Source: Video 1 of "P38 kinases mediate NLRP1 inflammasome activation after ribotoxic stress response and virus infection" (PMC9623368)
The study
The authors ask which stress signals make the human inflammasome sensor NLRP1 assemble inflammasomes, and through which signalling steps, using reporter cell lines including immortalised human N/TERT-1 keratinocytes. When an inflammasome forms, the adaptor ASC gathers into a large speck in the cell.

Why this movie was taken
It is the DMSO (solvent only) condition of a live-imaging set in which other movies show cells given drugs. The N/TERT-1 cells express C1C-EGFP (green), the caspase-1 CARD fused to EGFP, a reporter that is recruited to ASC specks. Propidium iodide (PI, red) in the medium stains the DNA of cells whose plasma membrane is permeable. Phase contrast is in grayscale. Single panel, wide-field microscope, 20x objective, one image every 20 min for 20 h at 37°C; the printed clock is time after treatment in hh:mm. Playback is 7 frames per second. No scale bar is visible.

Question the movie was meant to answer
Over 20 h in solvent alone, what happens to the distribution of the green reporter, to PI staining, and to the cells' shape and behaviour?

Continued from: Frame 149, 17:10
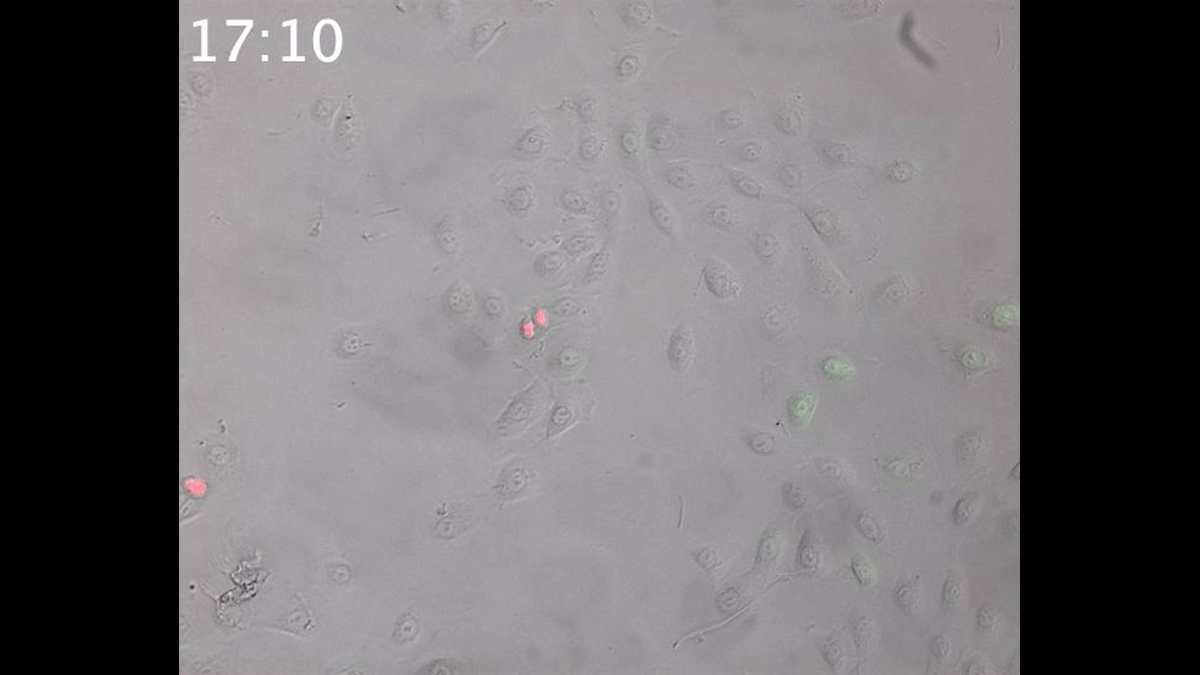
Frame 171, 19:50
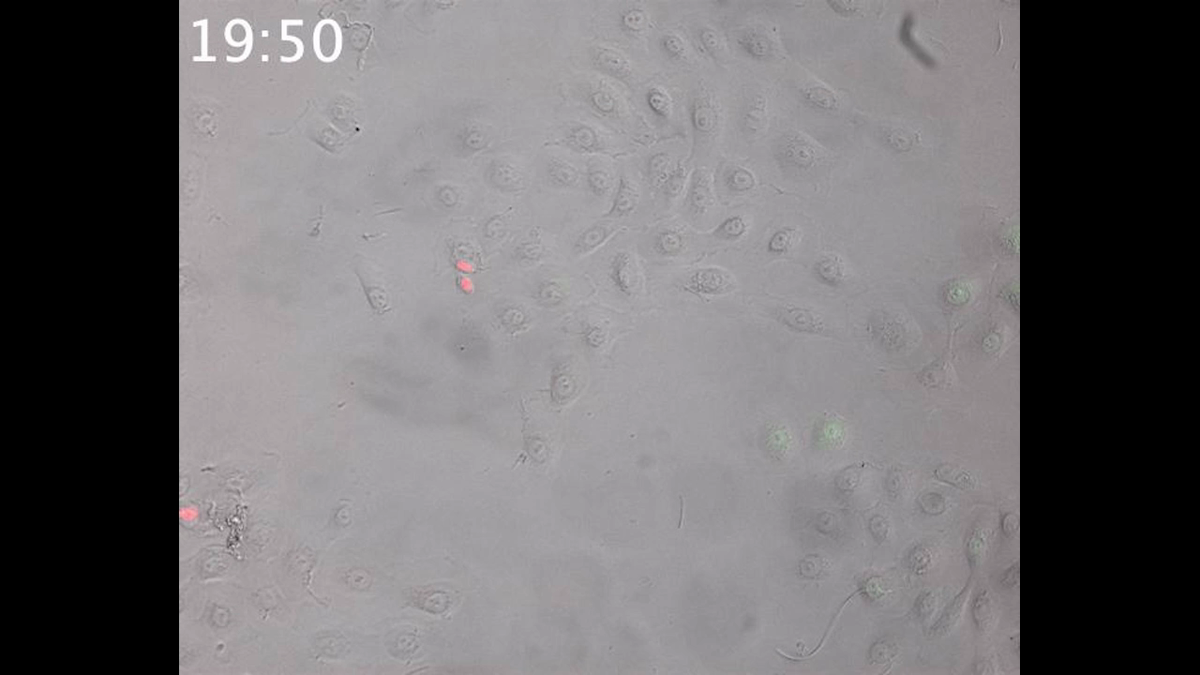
The keratinocytes end the 20 h in solvent alive and motile, and C1C-EGFP shows no clear inflammasome assembly. A faint reporter-positive cell in the island contracts into a small, brighter body at 18:00, partly respreads, tightens again at 18:30 and is spread and dim by 19:00, so the brightness again fits thickening rather than a lasting speck. The strong C1C-EGFP pair moves away from the island as broad, flat cells with diffuse reporter.

Two island-edge cells spread, meet by 18:30 and press side by side at 19:00, then part by 19:50. Their contact was therefore transient, probably because traction and repolarisation overcame any weak cadherin adhesion. The sharp line between them at 18:30-19:00 is a short piece of fibre that one of them was already carrying, not a visible junction. In the lower group, a weakly labelled cell still tows the long curved fibre, so cells keep pulling on loose material as they migrate.

The same PI-positive pair travels with a live neighbour, and I see no clear new death. Across the film, rounding reflected division or contraction; deaths outside the view and specks in weak expressors could still be missed.

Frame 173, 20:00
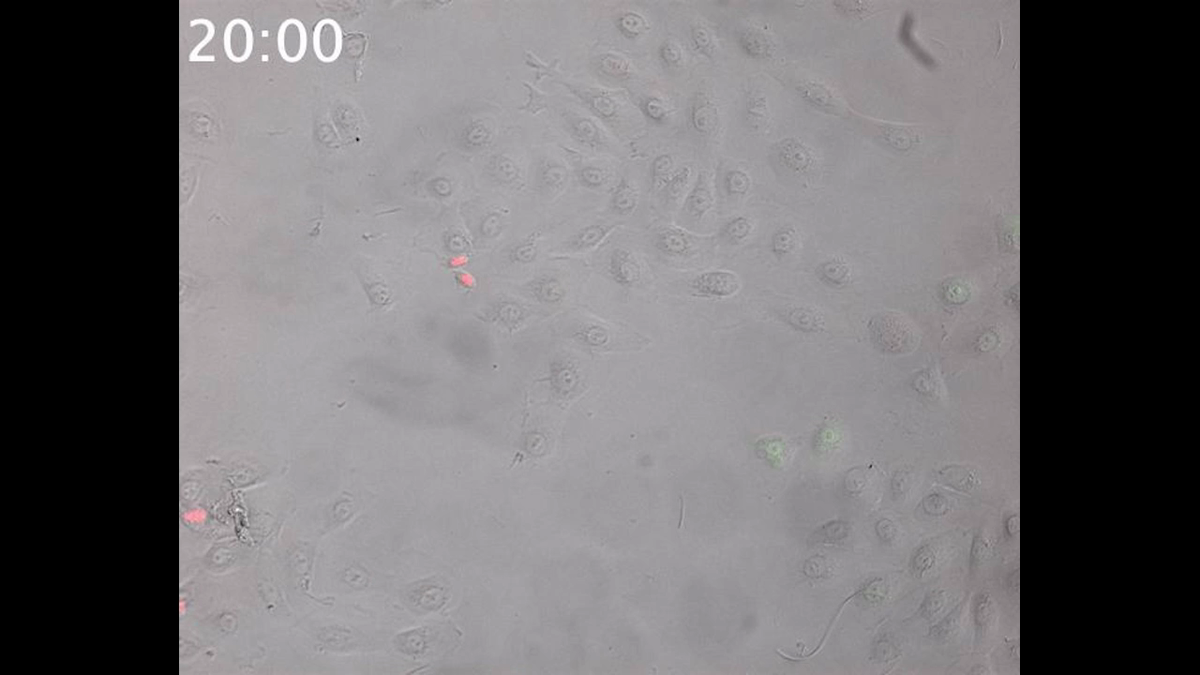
The keratinocytes finish the 20 h in solvent intact, still remodelling their edges and with no inflammasome assembly visible. In this last short step, a cell at the island's lower margin extends a broad, thin lamella onto bare substrate, probably through branched-actin growth. Near the outer edge, the thin process joining an unlabelled cell to its C1C-EGFP-positive neighbour is lost, so cell-to-cell links can break between two images. At the island's upper side, a thin process from one cell shows clearly again, as it has on and off since 18:30; it runs past the next cell, so I do not count it as a new contact. The weakly labelled cell in the lower group still holds the long curved fibre.

The C1C-EGFP-bright pair stays flat, with reporter diffuse and perinuclear, not gathered into a dominant speck. A second PI-positive body appears at the field edge beside the debris-bearing cells. The PI-positive body above it shifts inward too, so it was probably carried into view, but a death just outside the view cannot be excluded.

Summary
NLRP1 is held inactive at rest. From other work, its freed UPA-CARD fragment nucleates an ASC speck that recruits caspase-1, leading to gasdermin D pores and lysis. These keratinocytes show no such sequence in solvent. At 00:00 they form a packed epithelial island, with diffuse C1C-EGFP at varied levels and a few cells already PI-positive. From 01:00 they enter a wave of division that peaks near 03:20, when about ten cells are round or freshly paired, and continues to about 11:00. Rounding concentrates the reporter into bright spheres, which bleb briefly at mitotic exit and dim as the cells flatten. By 05:20 the island has loosened into migrating chains, probably because actin-driven motility outpaces junction building. By 11:50 the lower group has merged with the island; by 14:30 cell links are parting again. From 17:10 to 20:00 the cells are mostly separate, flat and intact, making only brief contacts. PI-positive remnants persist, several carried by live cells.

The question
Over 20 h in solvent, C1C-EGFP stays diffuse, nuclear or perinuclear, with no clear lasting speck. PI marks only a few bodies: six at 00:00 and 05:20, five at 09:20, three at 17:10 and four at 20:00. The changes fit remnants entering and leaving with moving cells. The cells stay alive, divide, scatter and migrate. The anisomycin movie of the same set shows that the reporter can report here: it has none of these compact spots up to 01:40, about 34 by 06:40 and about 40 or more from 09:00 to 20:00, while PI-positive bodies rise from none to about 84 and the cells shrink or balloon. The same spot search in solvent finds only dividing spheres and the rims of PI-positive bodies. The movie therefore answers clearly that there is no widespread activation or lysis. It answers only partly for rare events: many cells express little reporter, many PI-positive cells under anisomycin show no visible speck, and cells cross the field edge.

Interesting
1. The keratinocytes scatter: the island at 00:00 is mostly separate cells by 20:00. This could reflect growth factors, calcium or low density weakening cadherin junctions. The scattering is clear, its cause is not. Test it with raised calcium, EGFR inhibition and E-cadherin imaging, alongside untreated cells.

2. Divisions cluster early, with the peak near 03:20 and a smaller rise near 09:00, and are rare after about 11:00. Partial synchrony after plating or medium change is possible, as is nutrient depletion. I am fairly sure of the clustering, less so of its cause, since cells leave the field. Test with FUCCI tracking and medium renewal.

3. Live cells move dead and loose material. A PI-positive pair stays put until about 10:00, then travels up with the lower group and stays with live cells to the end. The long curved fibre present at 00:00 is picked up by a cell and dragged after about 10:00, so what looks like a long cell tail late in the film is this fibre. Transport is clear; whether the cells adhere to the remnants or partly engulf them is not. Membrane and actin labels would separate these.

